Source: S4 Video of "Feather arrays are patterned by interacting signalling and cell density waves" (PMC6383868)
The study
The authors culture pieces of embryonic dorsal skin, mainly chicken, and examine how cell signalling, mesenchymal cell movement and cell density relate to the layout of feather primordia.

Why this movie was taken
To follow individual cells of the dermis. The skin is an E6.5 explant (Methods say E6) from the Chameleon transgenic chicken line, treated on its dermal side with cell-permeable TAT-Cre. Scattered cells recombine at random and switch on cytoplasmic fluorescent proteins; green and red mark such cells, and unlabelled cells are not seen. No signalling drug is mentioned. This confocal plane is focused on dermal mesenchyme; a companion movie shows the epidermis. Top: green channel; middle: red; bottom: merge. Cyan arrowheads mark the dorsal midline, near the right side, so lateral skin is to the left. Images were taken every 15 min; the caption gives 9 h. The printed clock reads about 9:15 in the first frame and 9:00 in the last, so the sequence may loop or restart. Scale bar 200 µm.

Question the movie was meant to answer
Do individual mesenchymal cells move, how and in which direction, and does this differ between skin near the midline and more lateral skin?

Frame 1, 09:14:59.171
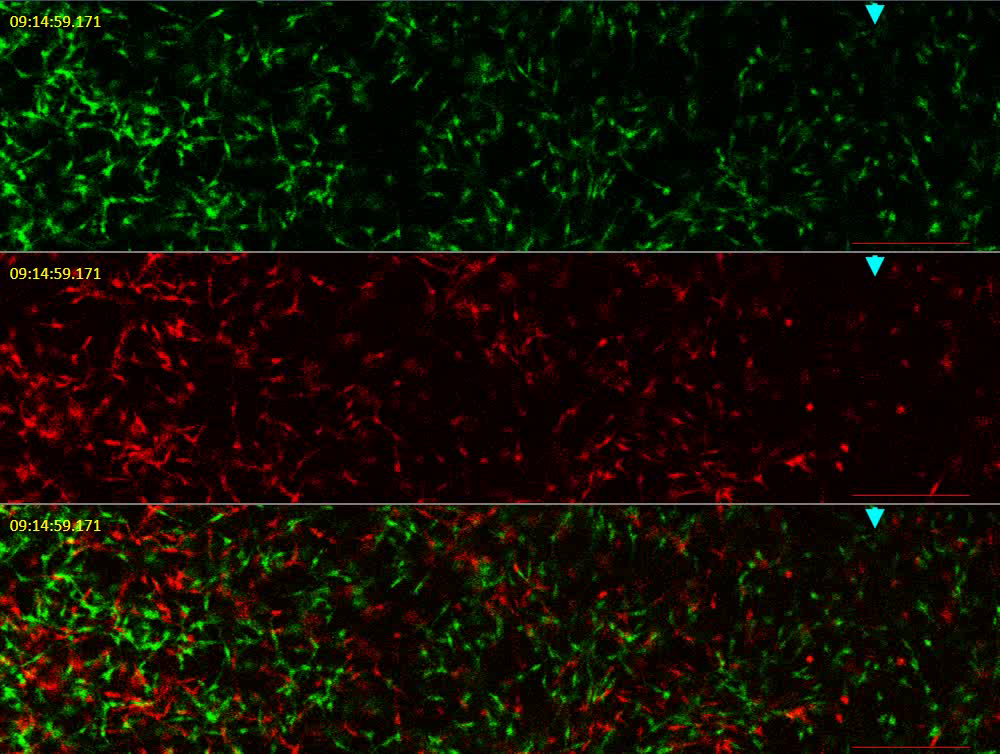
The dermis of this embryonic skin is a loose mesenchyme of single fibroblast-like cells in extracellular matrix, lying beneath an epithelial sheet. In chick back skin, feather primordia form when epidermal and dermal signals, including FGFs, gather dermal cells into condensations, first near the midline and then in successively more lateral rows. That gathering could come from directed migration, from random wandering with local trapping, or from tissue contraction carrying cells along. TAT-Cre recombination marks scattered cells with one of two cytoplasmic fluorescent proteins, filling their bodies and processes so that individuals can be followed among unlabelled neighbours.

Here the lateral mesenchymal cells are mostly spindle-shaped or branched, with thin processes pointing many ways, a form typical of motile mesenchyme. Toward the midline many labelled cells look smaller and more compact, though some are still elongated; rounding, or processes running out of the confocal plane, could explain this. Cells carrying either reporter intermingle without obvious compact, regularly spaced clusters. Labelling is denser laterally, but this may reflect uneven Cre uptake or focus, so it cannot be read as cell density. One frame cannot show movement, and the 9:15 clock means this may not be the culture's starting state.

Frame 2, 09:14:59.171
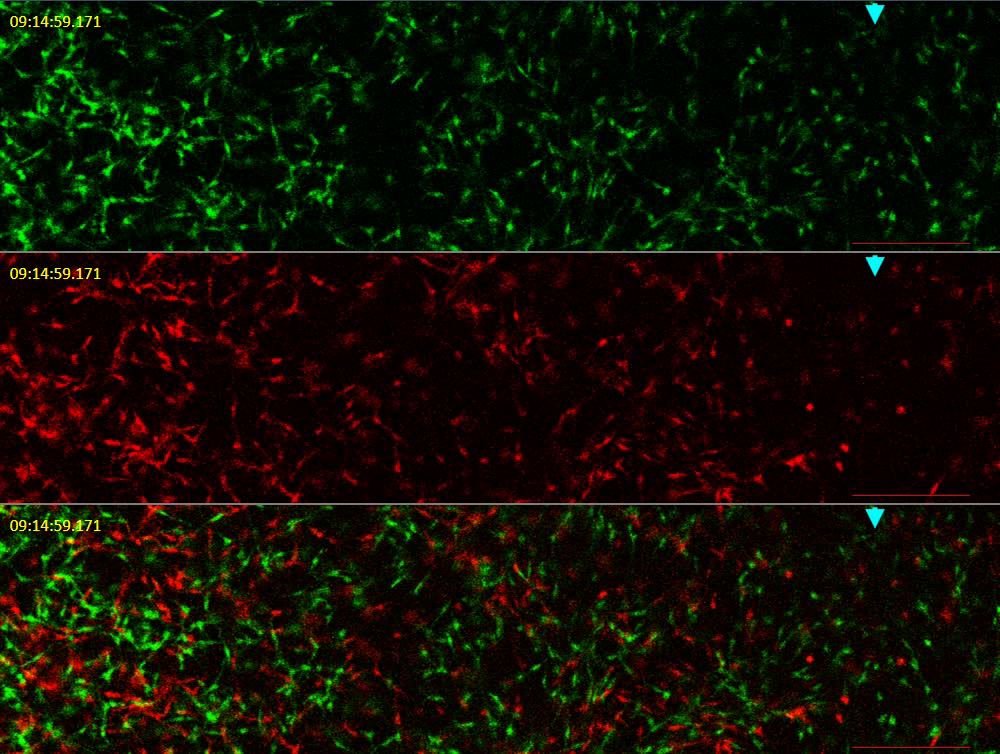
The dermal cells have not visibly changed. The same mesenchymal cells sit in the same places, with the same spindle or branched outlines laterally and the same compact bodies near the midline, and the clock has not advanced, so this is almost certainly the same time point shown again. The slight differences in grain and sharpness are image compression, not cells extending processes or altering reporter levels.

The stillness therefore says nothing about whether the cells are motile: no biological time has passed in which a fibroblast could crawl or the tissue contract. Directed migration, random wandering with local trapping, and bulk tissue movement all remain open. Later frames should help separate them, because neighbouring cells carried by contraction would shift together, whereas cells crawling on their own would change shape and exchange neighbours.

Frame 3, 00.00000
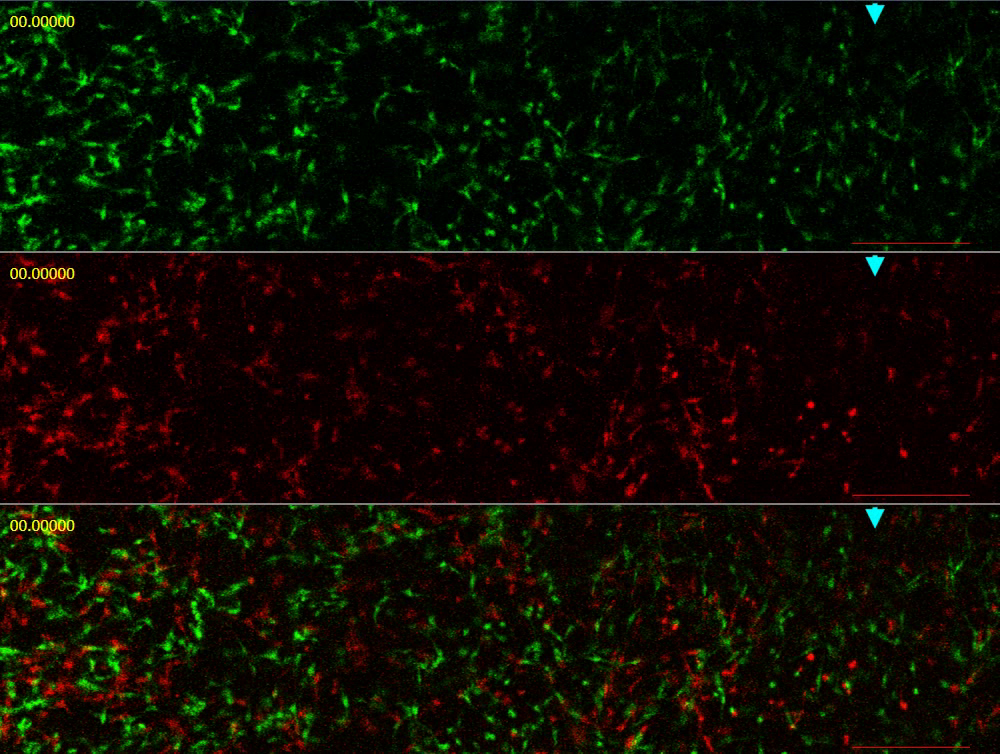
The recording has restarted at time zero, so this is the beginning of the culture sequence, and the earlier 9:15 images were its end. The jump is therefore not a sudden rearrangement of the dermis. Read forward, the two states are about nine hours apart, and the labelled mesenchyme differs almost everywhere. Apart from a compact red-reporter body near the midline that lies in the same place in both, I cannot confidently match individual cells, so neither paths nor directions can be read from this pair.

The lateral fibroblast-like cells are equally spread at both ends, with bodies about 1.7 to 1.9 times longer than wide, so there is no clear sign that they elongated as they recovered from dissection. What does differ is reporter level: lateral cells with either reporter, especially the red-channel one, are dimmer at time zero, while medial ones are hardly different. Protein was probably still accumulating after recombination; in chick limb, these reporters first appear 2–5 h after TAT-Cre (PMC11234372). Small, rounded labelled cells already lie near the midline at time zero, so that compact form did not first arise during the recording.

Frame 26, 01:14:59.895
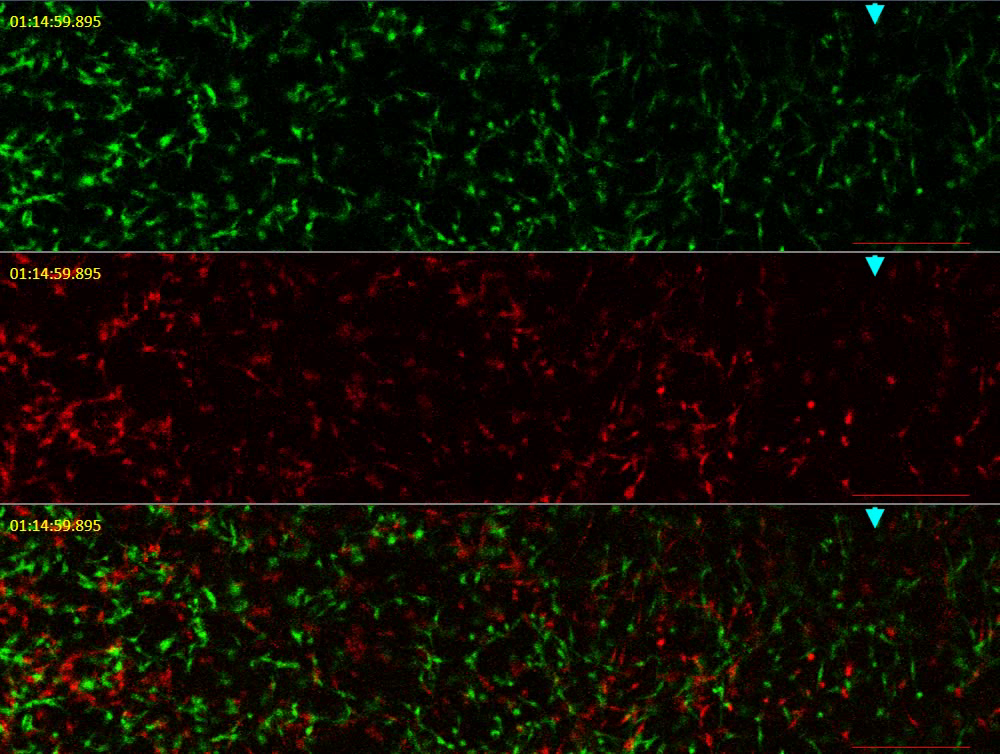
The dermal cells are crawling and dividing within a sheet that is itself creeping. Laterally, a small ring of labelled cells loosens and loses its outline, while a nearby hooked chain keeps its place for about 45 minutes and has partly broken up by 1:15. Neighbours change shape and spacing differently, which fits individual protrusion and retraction, although cells leaving the focal plane could mimic some losses.

Proliferation adds to this. Two green-reporter cells about 0.9 mm from the midline are round at 0:15, and by 0:30 each has become a pair of bodies about 15 µm apart; the pairs move 20 µm or more apart by 0:45. Another spindle rounds at 1:00 and splits by 1:15. These are mitoses, with daughters that soon separate.

Near the midline, three compact red-reporter cells shift 11–13 µm in much the same direction along the midline, while a fourth stays within about 2 µm. Averaged over labelled cells, medial mesenchyme drifts about 2 µm per hour along the midline and more lateral mesenchyme about as fast toward it, less clearly among red-reporter cells. Such tissue drift is too slow to explain neighbours trading places. No regularly spaced condensations have formed.

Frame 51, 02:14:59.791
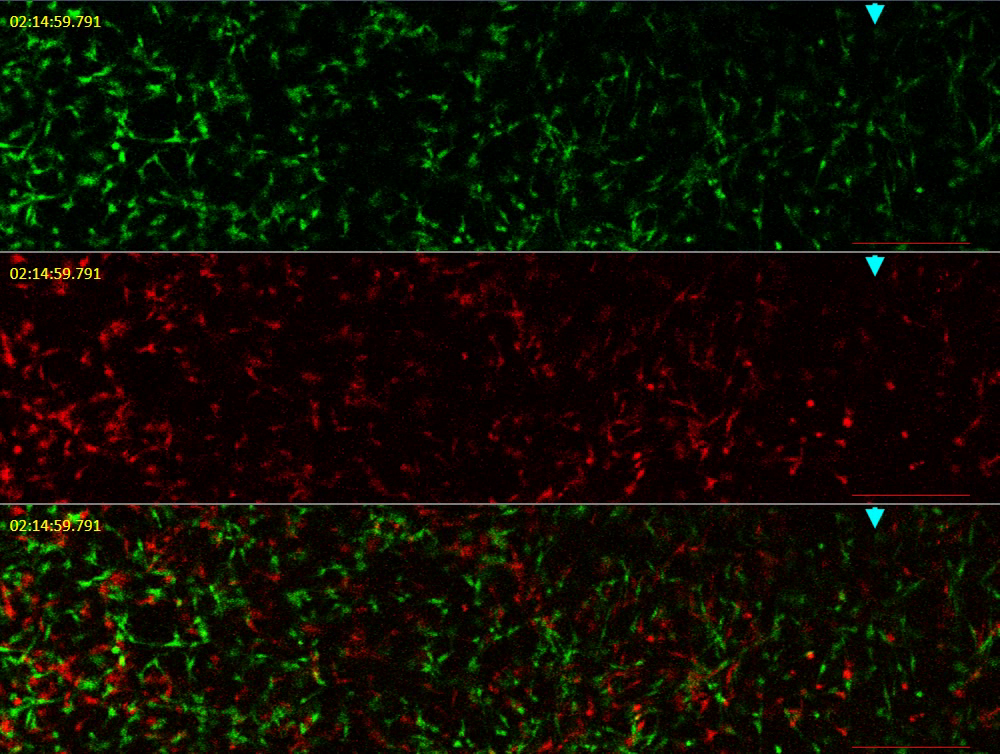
The lateral dermal cells keep remodelling their processes and contacts while the tissue carries them slowly. A partial ring of cells carrying the red-channel reporter loses its outline by about 1:45. Nearby, cells with the other reporter become more branched by 2:00, and by 2:15 thin processes bridge cells around an unlabelled gap. The bridge exceeds 100 µm, so it probably joins processes from several cells. This turnover within 15 to 30 minutes suggests actin-driven protrusion and retraction, although some processes may simply have entered the focal plane. The daughters of the spindle that divided at 1:00–1:15 are now about 25 µm apart, and a green-reporter cell in intermediate skin rounds at 1:45 and probably divides.

Individual cells face many ways, yet on average lateral mesenchyme moves about 2–3 µm per hour toward the midline and intermediate mesenchyme about 5. Near the midline, three compact cells shift 5–6 µm in the same general direction, while the stationary one again stays put. The companion movie, apparently the same explant, shows the epidermis over intermediate skin also moving toward the midline, so the shared part is probably tissue deformation rather than directed crawling. No lasting, regularly spaced condensations have appeared, and the gap is probably not an early pattern element, since unlabelled cells could fill it.

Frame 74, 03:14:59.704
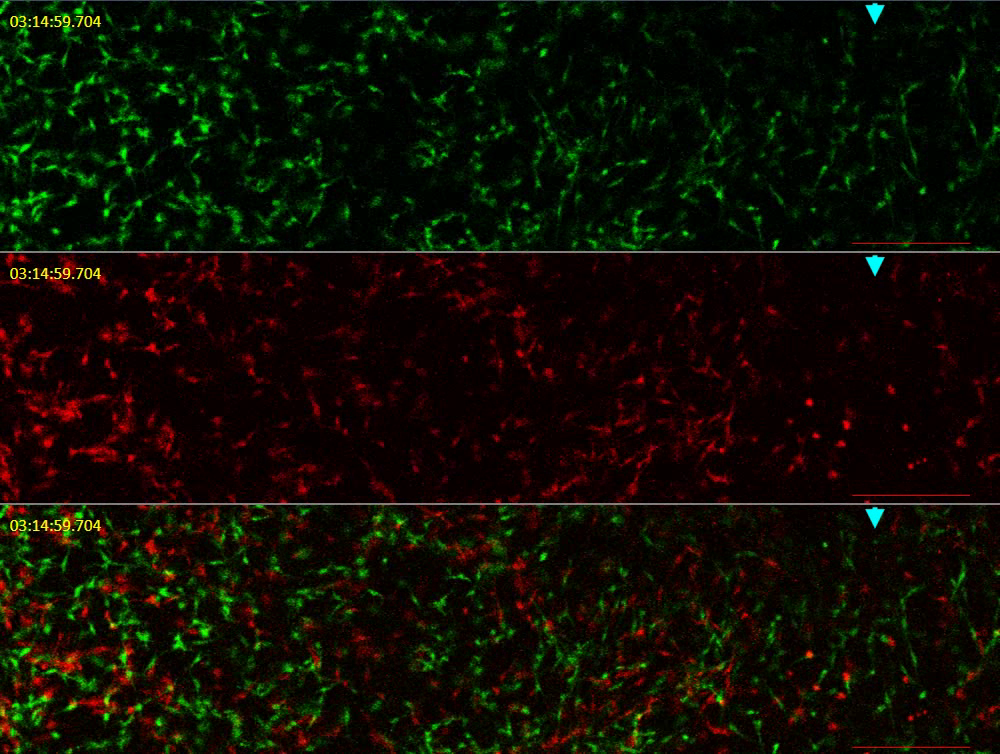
The lateral dermal cells keep exchanging contacts quickly, so the network they form is transient, and several cells divide. The process bridging the unlabelled gap breaks by 2:30, and by 2:45 shorter, branched cells occupy that area, supporting the earlier view that the gap was not a pattern element. Farther lateral, cells with the red-channel reporter form irregular, partly joined streaks by 2:45 that remain recognisable at 3:15; they lack the rounded, spaced form of condensations.

Mitosis occurs in lateral, intermediate and midline skin. Rounded cells become pairs at 2:15–2:30 and 3:00–3:15 laterally, and at 2:30–2:45 both in intermediate skin and about 60 µm from the midline. The intermediate daughters go from 8 to 25 µm apart in 15 minutes and the midline pair from 12 to 22 µm, so division itself spreads cells through the matrix.

Near the midline, some spindles look longer and several lie roughly parallel to the midline. Matrix alignment or tension might guide them, but a focal shift could also reveal more of their length. Lateral and intermediate mesenchyme still drifts about 2–3 µm per hour toward the midline. Medial compact cells move 2–5 µm, mostly along the midline; the stationary one does not follow and is no guide to the tissue.

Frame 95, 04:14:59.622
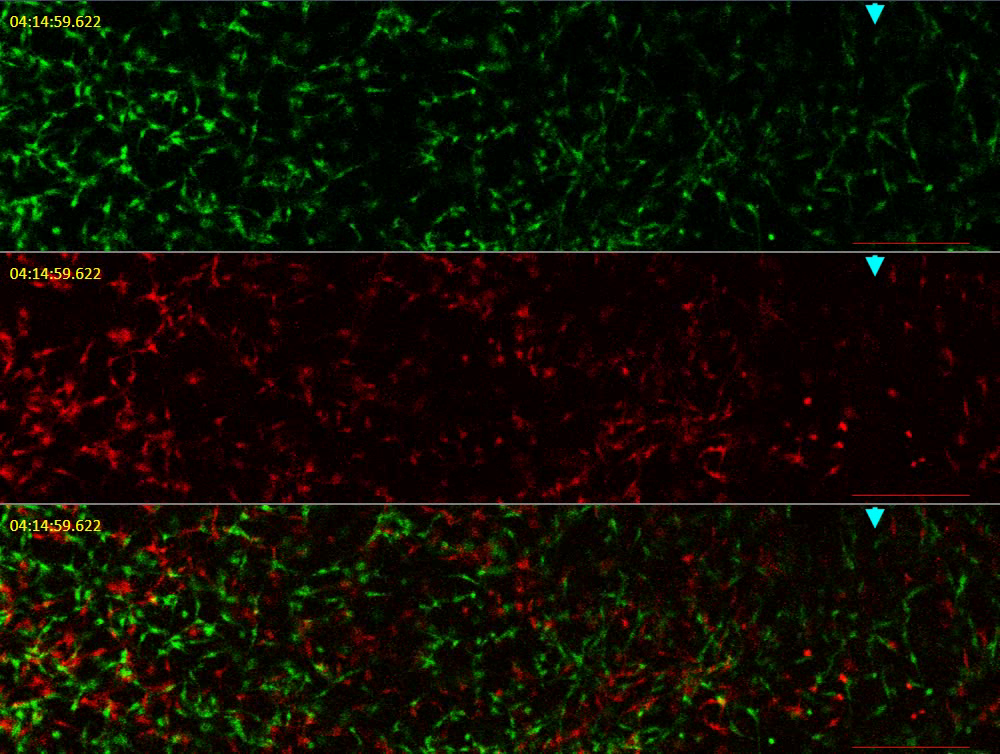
The lateral dermal cells keep trading neighbours, and the joined streaks of cells with the red-channel reporter prove short-lived. By 3:30 part of a streak has become a small ring about 40 µm across; it is a ragged cluster by 3:45, and by 4:15 mostly separate, differently oriented cells occupy the area. Nearby, thin curved processes now link several labelled cells. This loss of contacts supports temporary adhesion or chance crowding over early condensation.

Division continues to feed the mixing. A lateral green-reporter spindle rounds at 3:45 and is two bodies about 18 µm apart at 4:00. Just across the midline, a cell within a long strand rounds at 3:30; its daughters separate along the strand to about 26 µm by 4:00, so the strand persists partly as a line of related cells.

Closer to the midline, the compact cells move only about 4–6 µm in the hour, and a spindle strand and a crossing of spindles remain recognisable. Low displacement there is therefore not confined to rounded cells, but dimmer, sparser labelling could hide movement. Intermediate mesenchyme drifts fastest, 3–4 µm per hour toward the midline, with lateral mesenchyme at about half that rate and medial mesenchyme almost still on average.

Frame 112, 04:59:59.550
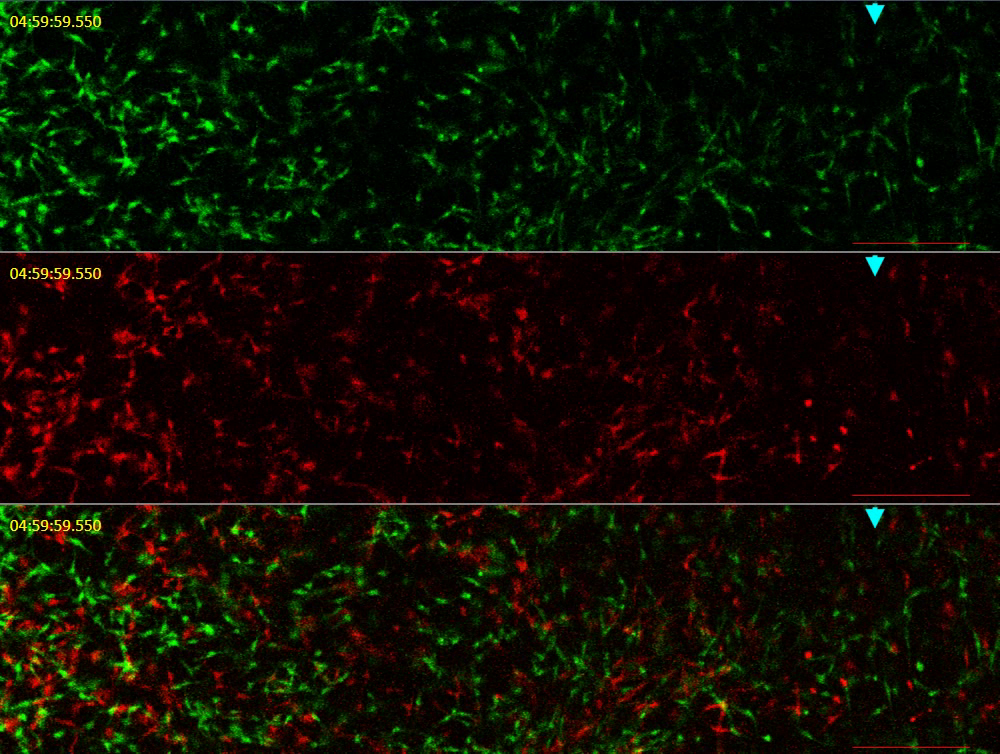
The lateral dermal cells keep crawling and reshaping locally, while the slow movement of the sheet changes direction in intermediate skin. Cells with the green-channel reporter change their branching and contacts between 4:15 and 5:00, while a broad lateral cell with the red-channel reporter stays within about 10 µm of its place. A thin column of red-reporter cells, roughly parallel to the midline, is visible by 4:30 and remains at 5:00. Farther medially, a small ring of green-reporter cells also persists. My contrast between changeable lateral and persistent medial skin was therefore too sharp, because both contain stable and changing cells.

A green-reporter cell about 0.4 mm from the midline rounds at 4:45 and is two bodies about 13 µm apart at 5:00; another, just across the midline, has rounded at 5:00.

Intermediate mesenchyme, until now carried toward the midline, instead moves about 6 µm per hour along it, and medial mesenchyme follows in the same sense at about 3. Four compact medial cells shift 3–7 µm that way. Cells with either reporter share the change, as expected if tissue is deforming under tension, though its source is not visible. The surviving ring, being hollow and isolated, is weak evidence for a condensation.

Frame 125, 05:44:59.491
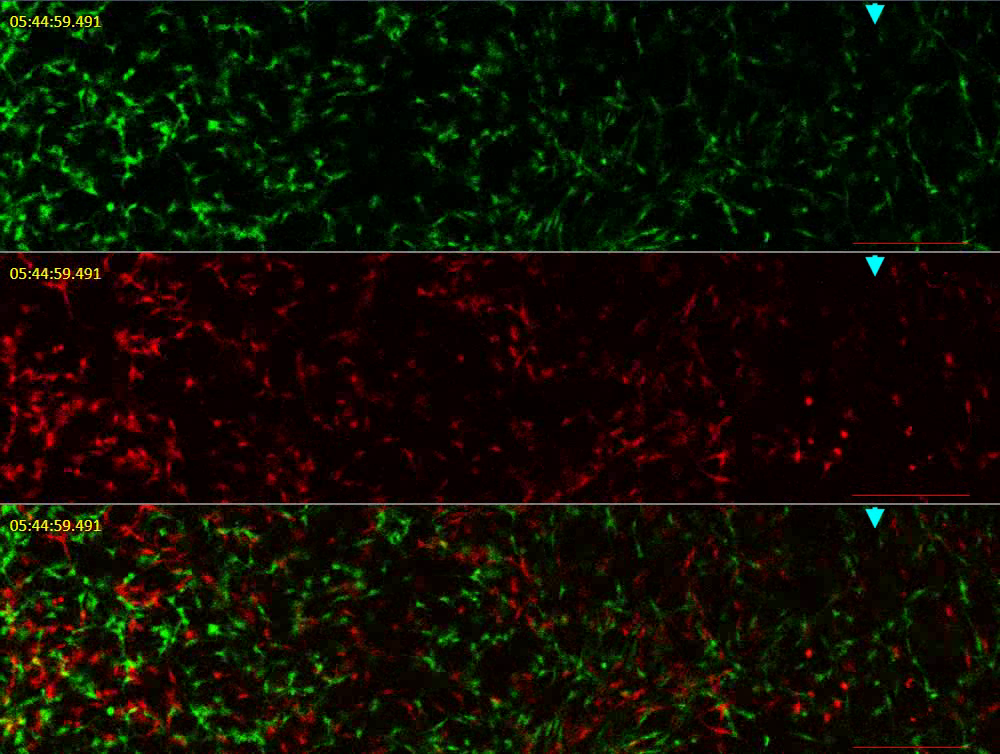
The lateral dermal cells remake contacts while some of the framework they form persists. A chain of green-reporter cells ending in a bright knot holds through 5:30. By 5:45 the knot has faded and nearby cells show new branched, curved links, probably from processes extending and retracting, though cells shifting in depth could contribute. An arc of red-reporter cells, clear at 5:15, becomes a group of blunter, more separate bodies. The thin red-reporter column beside it and the green-reporter ring in intermediate skin stay in place, suggesting some contacts or matrix attachments last over an hour.

The compact green-reporter cell just across the midline at 5:00 has divided: by 5:15 two slender bodies about 20 µm apart lie in its place, rejoining the long strand there. Laterally, one green-reporter and one red-reporter cell round at 5:30 and are pairs 11–14 µm apart at 5:45.

Four compact red-reporter cells near the midline move 6–7 µm, mainly along the midline and in the same sense, matching a medial drift of about 3 µm per hour. Lateral mesenchyme creeps toward the midline while intermediate mesenchyme now has a slight component away from it, so the two are converging. There is still no convincing condensation.

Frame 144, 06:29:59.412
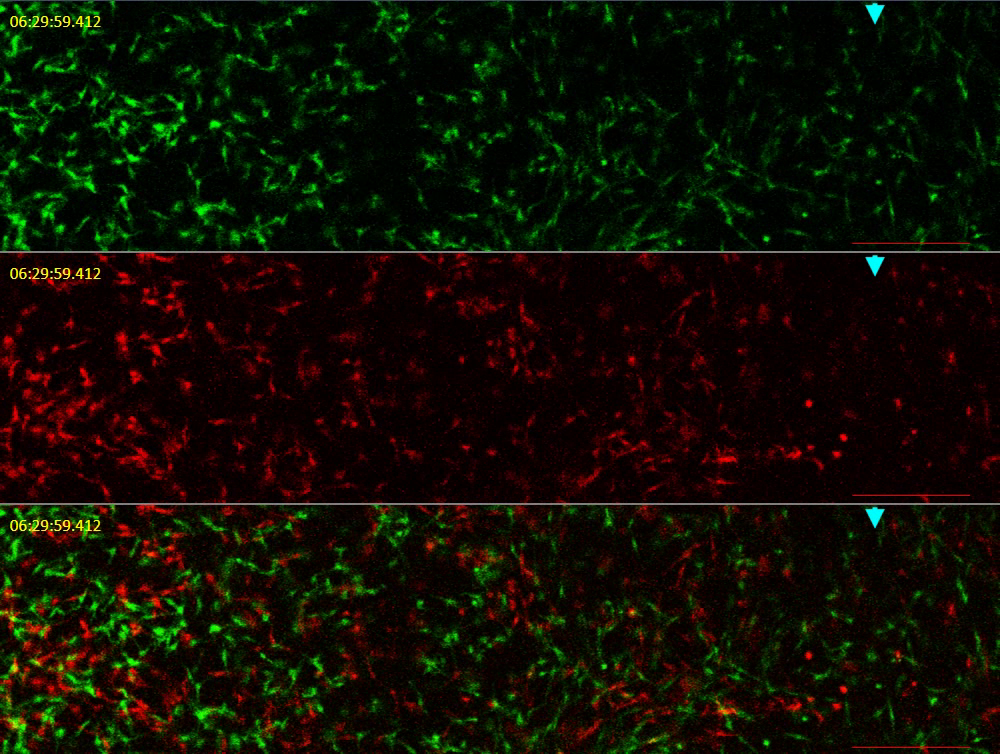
The lateral dermal cells keep reshaping and exchanging contacts. The curved links among green-reporter cells break up, and by 6:30 branched bodies crowd beside an unlabelled gap. A joined group of red-reporter cells separates by 6:30, and farther medially a loose, hollow ring about 70 µm across emerges from 6:00 and is clearest at 6:30. Cells probably make these figures by extending and retracting processes, though shifts in depth could contribute. The new ring is too loose and isolated to count as a condensation. The green-reporter daughters born laterally at 5:45 elongate and move from 11 to about 30 µm apart by 6:15, so newborn cells move off quickly.

Nearer the midline, the long, curved green-reporter strand fragments, while a straighter one farther across it shortens, so medial spindles also remodel. The compact red-reporter cells shift 5–10 µm in nearly the same direction along the midline, and medial mesenchyme as a whole drifts about 4 µm per hour that way. Only the stationary body, displaced about 4 µm, lags. Lateral mesenchyme moves about 2 µm per hour toward the midline and intermediate mesenchyme about as fast away from it. The sheet is therefore being deformed slowly while cells wander within it.

